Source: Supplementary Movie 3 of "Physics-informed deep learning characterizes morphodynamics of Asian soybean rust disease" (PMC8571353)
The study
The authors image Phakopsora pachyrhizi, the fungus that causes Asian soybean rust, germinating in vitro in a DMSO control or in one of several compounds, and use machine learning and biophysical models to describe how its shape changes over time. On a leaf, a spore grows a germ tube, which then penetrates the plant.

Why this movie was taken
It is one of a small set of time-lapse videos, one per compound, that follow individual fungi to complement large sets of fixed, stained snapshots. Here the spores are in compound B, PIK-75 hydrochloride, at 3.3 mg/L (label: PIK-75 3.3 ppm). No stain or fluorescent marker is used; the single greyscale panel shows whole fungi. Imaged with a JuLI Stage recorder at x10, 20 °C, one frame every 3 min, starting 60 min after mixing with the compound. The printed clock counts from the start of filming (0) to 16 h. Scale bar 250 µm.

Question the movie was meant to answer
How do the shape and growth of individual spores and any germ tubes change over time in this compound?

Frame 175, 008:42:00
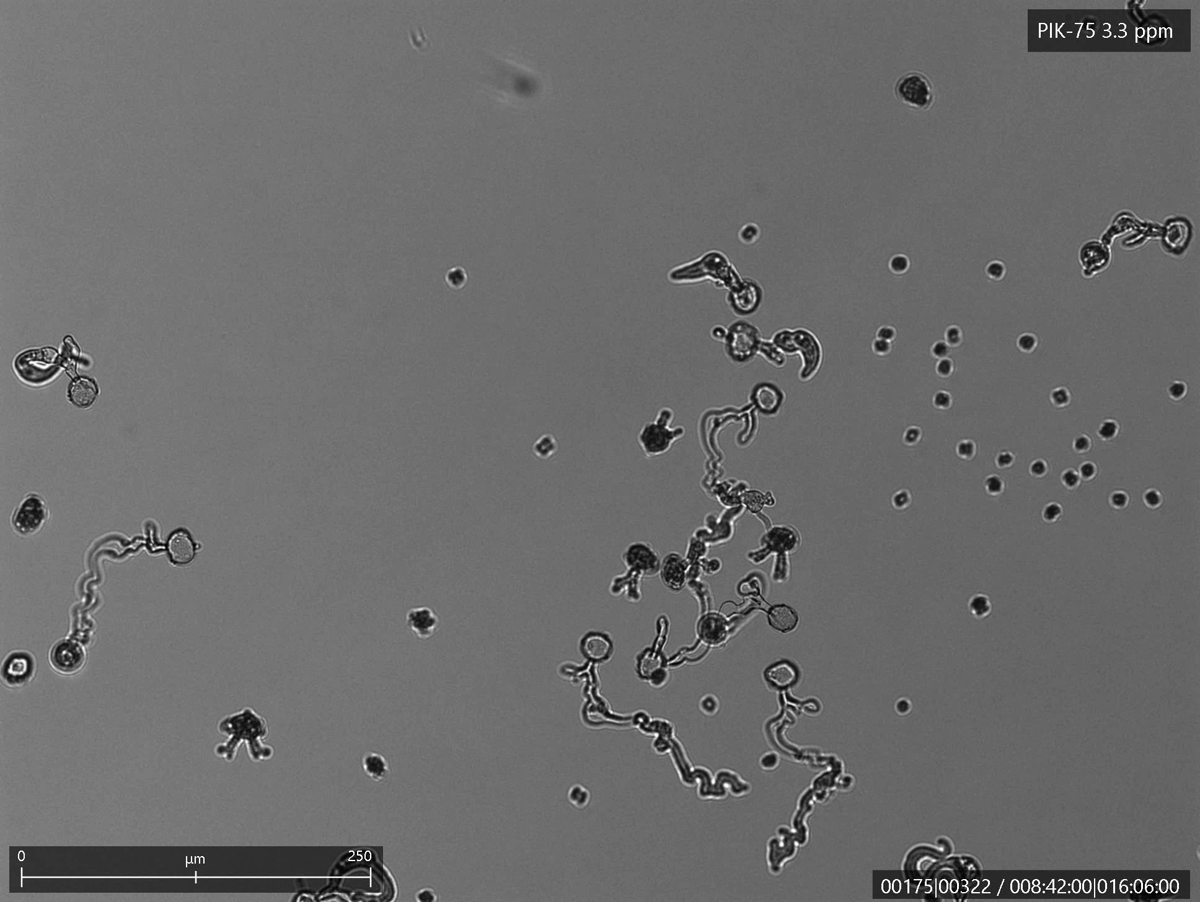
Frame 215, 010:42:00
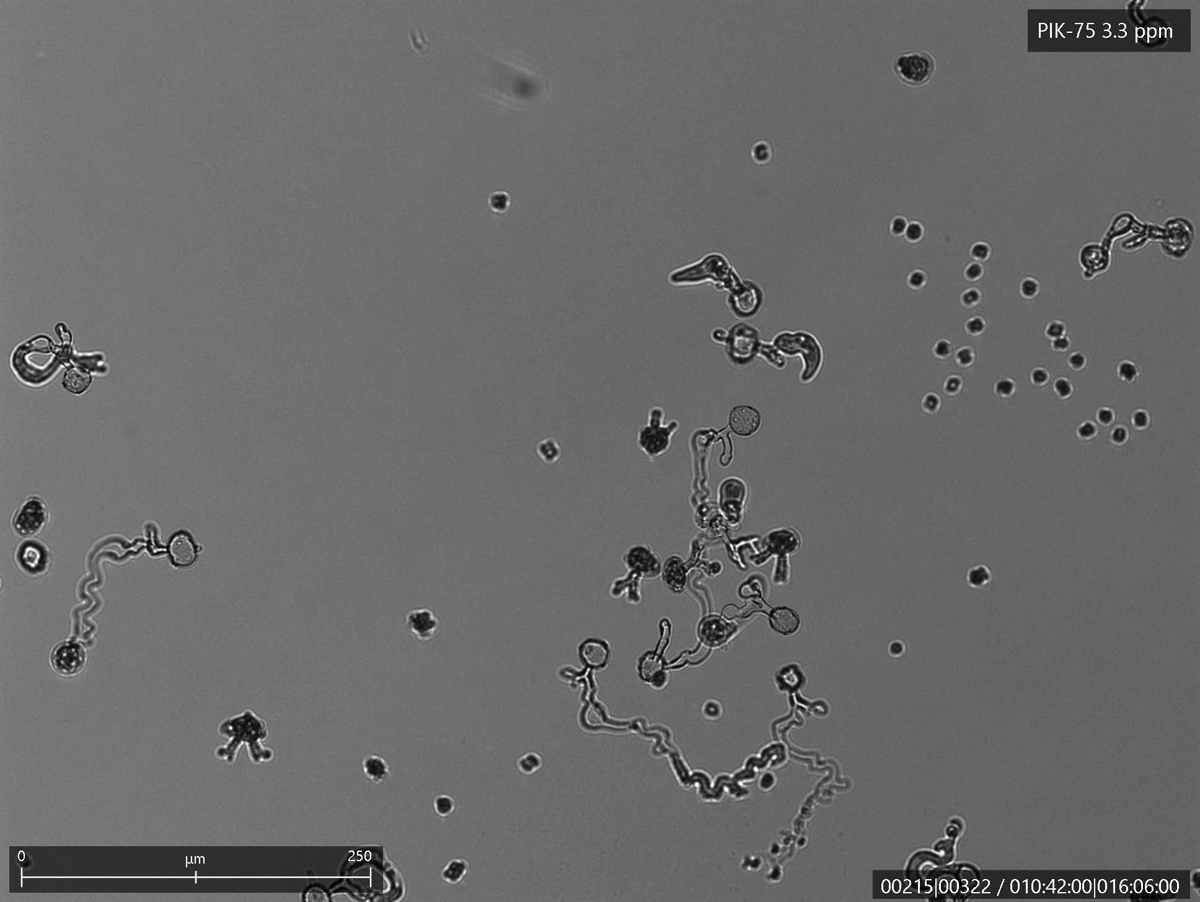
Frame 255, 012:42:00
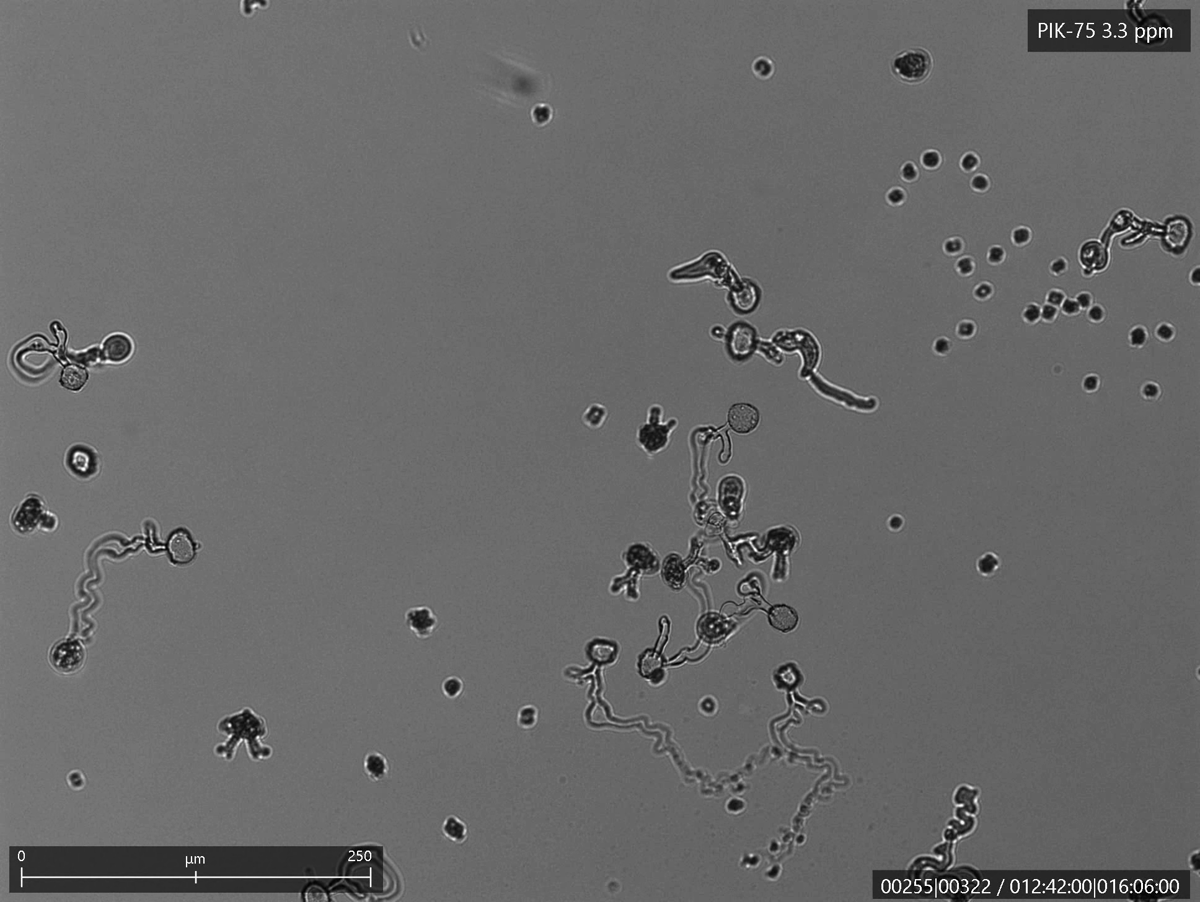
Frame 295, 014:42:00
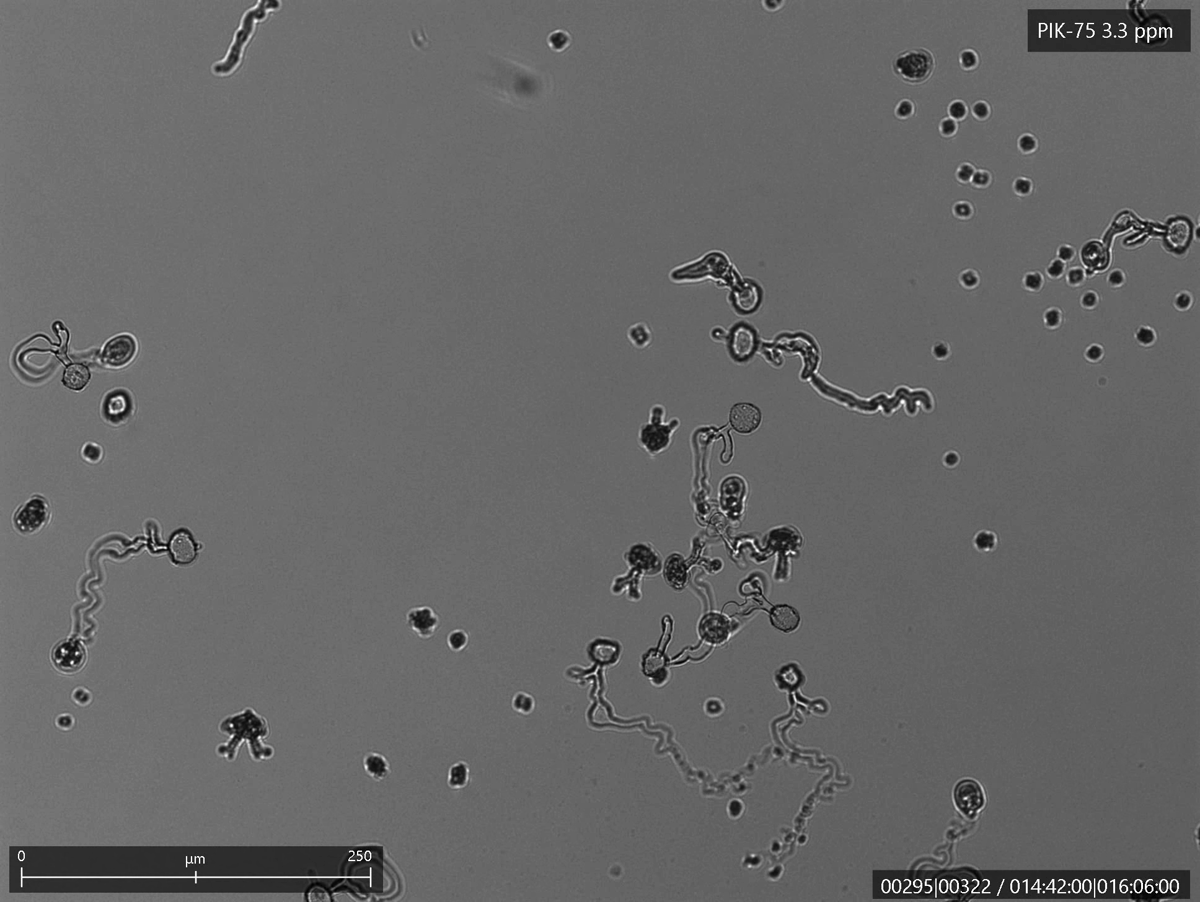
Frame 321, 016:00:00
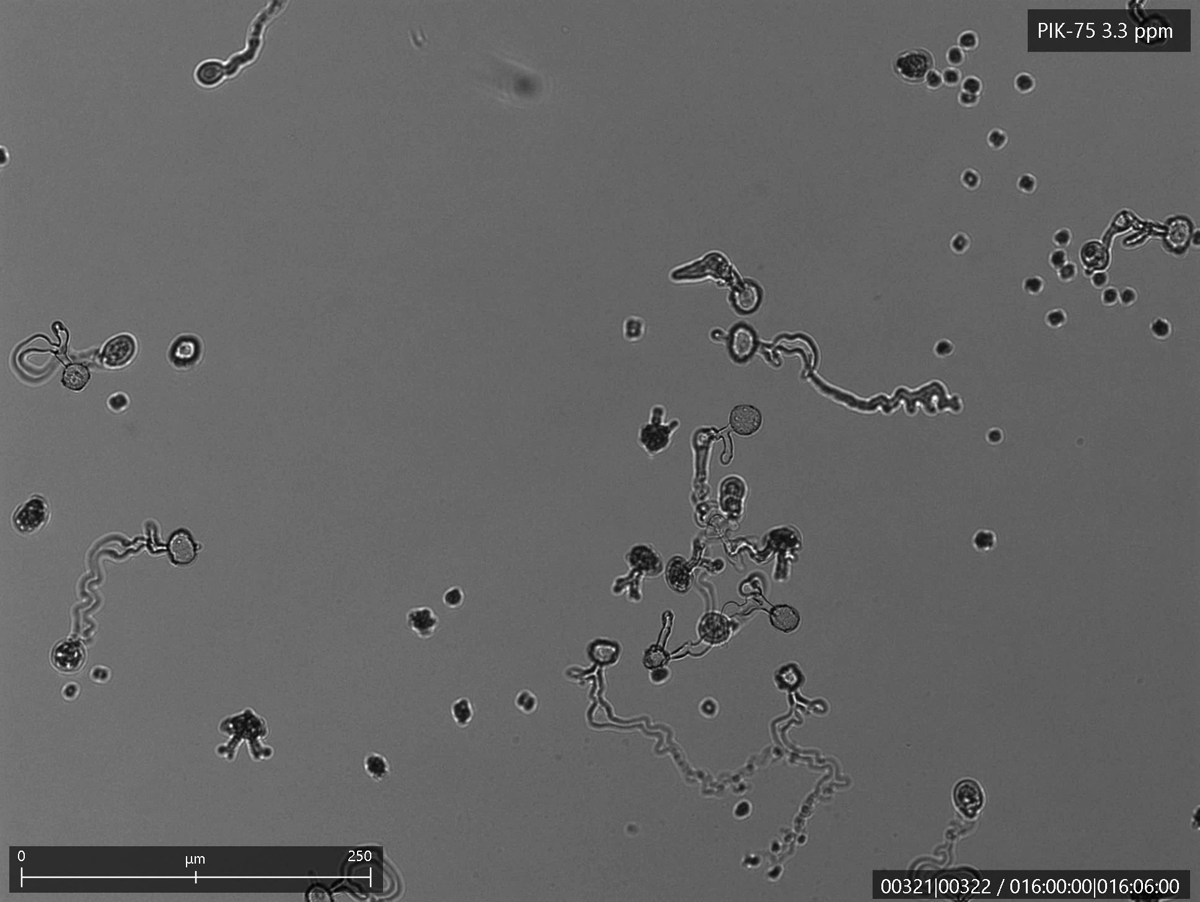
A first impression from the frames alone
Growth restarts through a narrow exit after a pause of about seven hours in continuous compound. Seen: the club tip makes no clear advance from about 4:03, becomes vacuolated, then emits a nub at 11:06 and a tube with a narrow base while the club progressively clears. Its uppermost neighbour, with a similar paused club, does not restart by 16:00. Inference: a stalled germling can be dormant rather than dead and can set up a new polarity site. Local loss of free compound, adaptation, slow recovery of turgor, or an appressorium-like club emitting a peg that became a tube could each explain it. A snapshot assay would have scored this cell as arrested.

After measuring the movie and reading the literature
A stalled rust germling regrows after seven hours
One soybean rust germling in the drug PIK-75, of about eight stalled ones in the movie, stopped lengthening for six and a half to seven hours, then pushed a new tube out through a narrow neck near its old tip and emptied into it, so this one cell was paused and not dead.

What is missing comes first: no drug washout, drug measurement, viability dye or tip marker exists here, and not every germling was tracked. The cause of the event is untested.

A soybean rust germling normally grows one tube and ends it in a rounded appressorium into which the contents move, as the DMSO movie shows. In PIK-75 germlings branch early, swell and bend. One of about eight germlings that stall in this field, the hooked club above the central group, later restarts. Of two stalled clubs, one restarts and the other does not.

In that cell the pause is real. A kymograph shows the tip advancing until about 4.2 h, a flat edge until about 11.0 h, then a new advancing edge. Segmentation gives a lowest edge of 381.3 +/- 0.45 px and an area of 2316 +/- 32 px2 over frames 86-216. The stop is not perfectly sharp: area rises slightly until about 4.6 h, and the tip creeps about 0.3 px/h. The pause is therefore 6.4-6.8 h. At frames 221-223 a bright point and then a nub appear on the outer side of the tip, and the nub widens beyond a pinched base. It grows at about 32 µm/h at first, then slows in projection as it zigzags, while the old club clears. Drift is about a pixel.

The cell was alive during the pause, since it regrew. Dormancy as a regulated state and a newly made polarity site are inferences; the exit is only a few pixels from the old tip.

Several causes fit. A delayed outgrowth from an appressorium-like swelling is my weak first choice, because one other germling makes a round end with a narrow nub, but that nub stalls. Small particles, perhaps precipitated drug, appear early and stop enlarging about two hours before the restart. Yet some neighbours grew throughout, most stalled ones never restarted, and the new tube bends again. Internal motion did not distinguish the restarting club from its neighbour.

None of the four other movies gave an identified restart, though several map hits were not inspected. Late tubes in carbendazim and Solatenol came from spores that seem not to have germinated before.

In the parts read, the paper describes branching and slower growth and analyses hours well before this restart. Figs 1, 3 and 4 remained unopened. Recovery of intact inhibited hyphae is known after echinocandin removal in Aspergillus. What is left is one well-timed example in a rust fungus without washout.

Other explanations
1. Adaptation or slow recovery of turgor or energy in one cell (about 25%). For: vacuolation, then renewed growth, and cell-to-cell difference. Against: area does not visibly swell before onset; nothing measured directly. 2. Falling free drug (about 20%). For: small dark, somewhat faceted particles, perhaps precipitate, rise from 0 (frame 21) to 25 (frame 61) and 35 (frame 81), and their median area levels off near 125 px2 by frame 181; none are conspicuous in the other movies' sheets. Against: particles are unidentified and plateau about 2 h before onset; several neighbours grew throughout; about 6 of 8 stalled germlings clearly did not restart; the new tube zigzags again. 3. A spontaneous delay not caused by the drug (about 15%). For: late tubes from spores in carbendazim (about frame 246) and Solatenol (about frame 155). Against: those appear to be first germinations, not restarts. 4. Slow continuous growth mistaken for a pause (under 3%): creep is only about 0.3 px/h. 5. Another germling, debris, focus or drift (under 3%): the tube is attached and the club empties into it. About 5% is left for causes not listed.

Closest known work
Nearest opened: PMC3334906 (passages), Aspergillus fumigatus in echinocandins. Same: intact inhibited cells recover and lysed ones do not. Differs: another fungus and drug, recovery after drug removal, microcolony measurements. What is left as new is narrow: one rust germling resuming in a PIK-75 well without washout, with the pause timed at 3-min resolution. PMC8571353 (source, opened): same cells and drug; branching and slow growth, no restart in what was read. PMC11069582 (opened; only methods and references matched): echinocandin tolerance, no matching restart found. PMC12884456 and PMC6078979: abstracts only, so whether they show resumption is unknown. No PIK-75 antifungal or rust restart match in 7 searches of open titles and abstracts.

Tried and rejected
Internal motion as a viability test went against a clean reading: 8-11 in the focal club, 7-9 in the non-restarting neighbour, 2-3 in a dark short germling, about 1.5 in background; not normalised for texture, so it does not separate restarter from non-restarter. New-area maps catch the focal tube at (845,396) and (906,400), but drifting particles crowd the main movie. DMSO has nothing above 90 px2 after frame 175, but three hits of 632-877 px2 between frames 135 and 175 were not checked at full size. Several carbendazim and Solatenol hits, for example Solatenol (433,790) at frames 215-255, were also not inspected; TOU-951 hits after frame 95 are isolated and read as drifting debris. Late tubes in carbendazim and Solatenol were viewed and rejected as restarts. The first full-stack run failed for memory.

